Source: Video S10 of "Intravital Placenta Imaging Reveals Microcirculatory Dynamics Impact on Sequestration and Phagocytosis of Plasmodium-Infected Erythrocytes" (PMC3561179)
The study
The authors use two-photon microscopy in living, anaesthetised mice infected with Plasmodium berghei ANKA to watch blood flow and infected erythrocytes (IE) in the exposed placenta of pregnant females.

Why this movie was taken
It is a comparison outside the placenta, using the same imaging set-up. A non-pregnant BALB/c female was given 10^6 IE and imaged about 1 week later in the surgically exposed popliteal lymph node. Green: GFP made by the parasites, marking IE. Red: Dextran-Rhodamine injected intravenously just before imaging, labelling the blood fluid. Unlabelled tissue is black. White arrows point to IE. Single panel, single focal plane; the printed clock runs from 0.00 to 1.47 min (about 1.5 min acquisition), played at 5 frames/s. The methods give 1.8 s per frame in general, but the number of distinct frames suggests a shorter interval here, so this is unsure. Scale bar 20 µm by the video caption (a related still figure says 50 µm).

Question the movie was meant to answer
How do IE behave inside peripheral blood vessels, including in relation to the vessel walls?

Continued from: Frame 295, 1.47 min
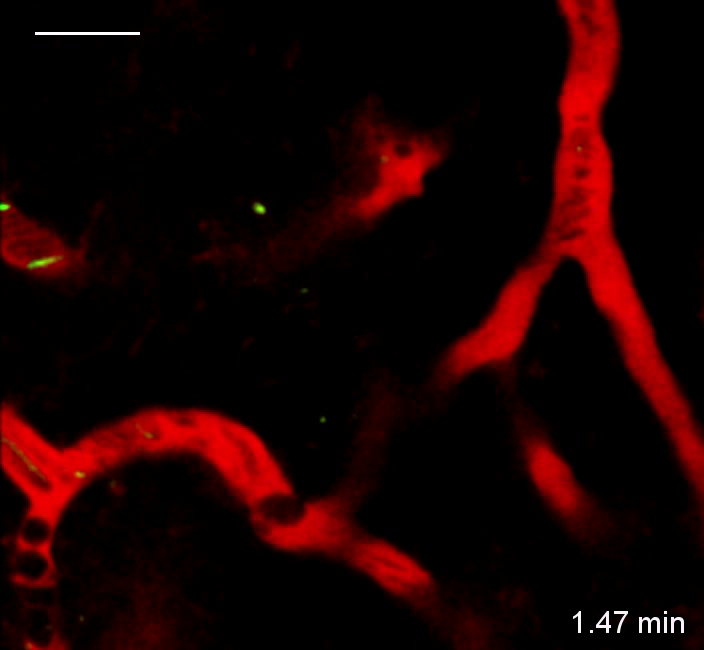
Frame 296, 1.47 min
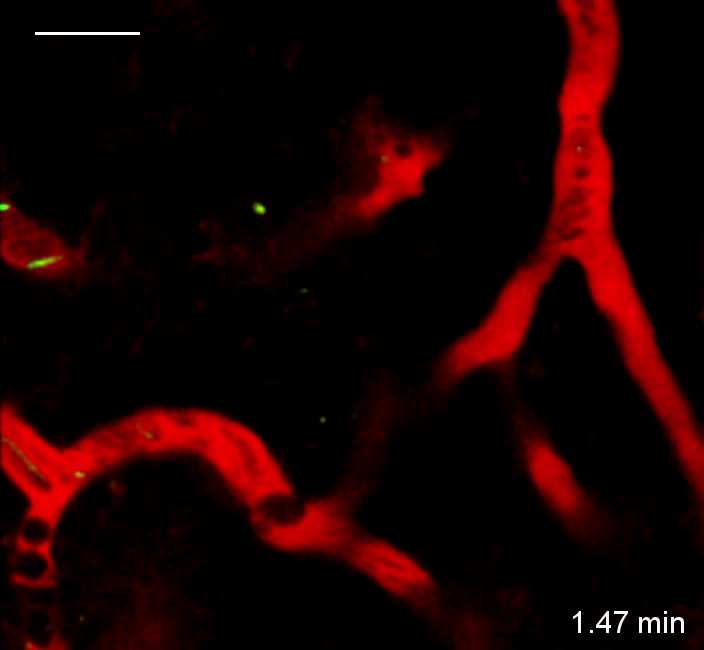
No new biology can be read here: the clock still reads 1.47 min, and every infected erythrocyte, dye-excluding cell and plasma gap is identical to the previous frame, including streaks left by cells caught moving. Live flow had rearranged these vessels at every earlier step, so this is a repeated image, and the stillness is not evidence that IE have stopped or adhered.

The conclusion therefore rests on the earlier frames: IE mainly transit these perfused vessels, with possible delays of seconds, while the presumed leukocyte at the bend keeps its place. Two sites remain candidates for retention: the blurred vessel, where GFP spots creep and pause, and the fixed, bright spot outside visible vessels, which could be an IE held in an unperfused capillary, though phagocytosed parasite material or autofluorescence would look the same.

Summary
The lymph node's small vessels carry plasma, uninfected cells and P. berghei-infected erythrocytes (IE) together. Dextran-Rhodamine stays largely inside them throughout, so they remain perfused without gross leakage. IE enter and leave from start to finish: streaks in the arched vessel are replaced at nearly every step, and clusters at its junction clear at 1.05-1.08 and 1.41-1.44 min. Some IE may pause for seconds, at the arch junction's inner wall (0.42-0.57 min), in the Y-shaped vessel's right branch (0.60-0.63) and in the separate segment (0.69-0.75).

Flow is uneven in time and place. The Y-shaped vessel's stem and branches alternate between crowded cells and nearly pure plasma. In the arch, cells drawn into streaks, some 10-24 µm long, in the first half give way to mostly compact cells from about 0.9 min, probably because flow slows, before a long streak returns at 1.47. Meanwhile a presumed leukocyte keeps its place at the arch's bend as IE pass. In the side branch, cells creep: a round body recedes 2-3 µm from the junction by 0.42 min, then another, seen from 0.57, advances about 5 µm toward it and is gone by 1.44, with more following.

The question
The movie answers partly. IE in these vessels mainly travel with the blood, sometimes close to the wall, without demonstrable lasting adhesion. Replacement of GFP in the arch (0.12-0.15, 1.26-1.29, 1.41-1.44 min) shows this best. Brief tethering remains possible at the three sites above, but successive IE would look similar. In the blurred vessel beside the stem, a dim GFP spot appears at 0.57 min, creeps nearly 4 µm by 0.75, then stays within about 2 µm until about 1.29; a second spot about 3 µm away replaces it by 1.35. These could be slow or briefly adherent IE, or parasite material in phagocytes. The presumed leukocyte shows that lasting arrest would be detectable. Contacts shorter than 1.8 s, rolling and flow direction in the main vessels are unresolved. One plane in one mouse, without a placental view, cannot support a general comparison.

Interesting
1. A dye-excluding body about 9 µm across stays at the arch's bend throughout while IE pass. It is probably an adherent leukocyte, perhaps responding to infection. I am confident it persists, but only moderately sure of its identity. Labelling leukocytes (CD45, Ly6G) and blocking integrins would test this, with uninfected mice as controls.

2. The side branch moves a file of dye-excluding bodies toward the arch at about 0.1 µm/s from 0.63 to 1.41 min, and the leading one disappears at the junction. Leukocytes rolling in brain venules of P. berghei-infected mice move at about 5-23 µm/s (PMC4102563), so this is not ordinary rolling; crawling leukocytes or erythrocytes in a nearly stalled side stream would fit. I am confident of the movement, not of the cell type. Fast z-stacks with erythrocyte and leukocyte labels would separate these, and line scans would measure flow.

3. A bright GFP spot outside visible vessels hardly moves for 1.5 min. It could be parasite material in a phagocyte, an IE stuck in an unperfused capillary, or autofluorescence. I am sure it is stationary, not what it is. Macrophage and endothelial labels, spectral imaging and mice given GFP-negative parasites would distinguish them.

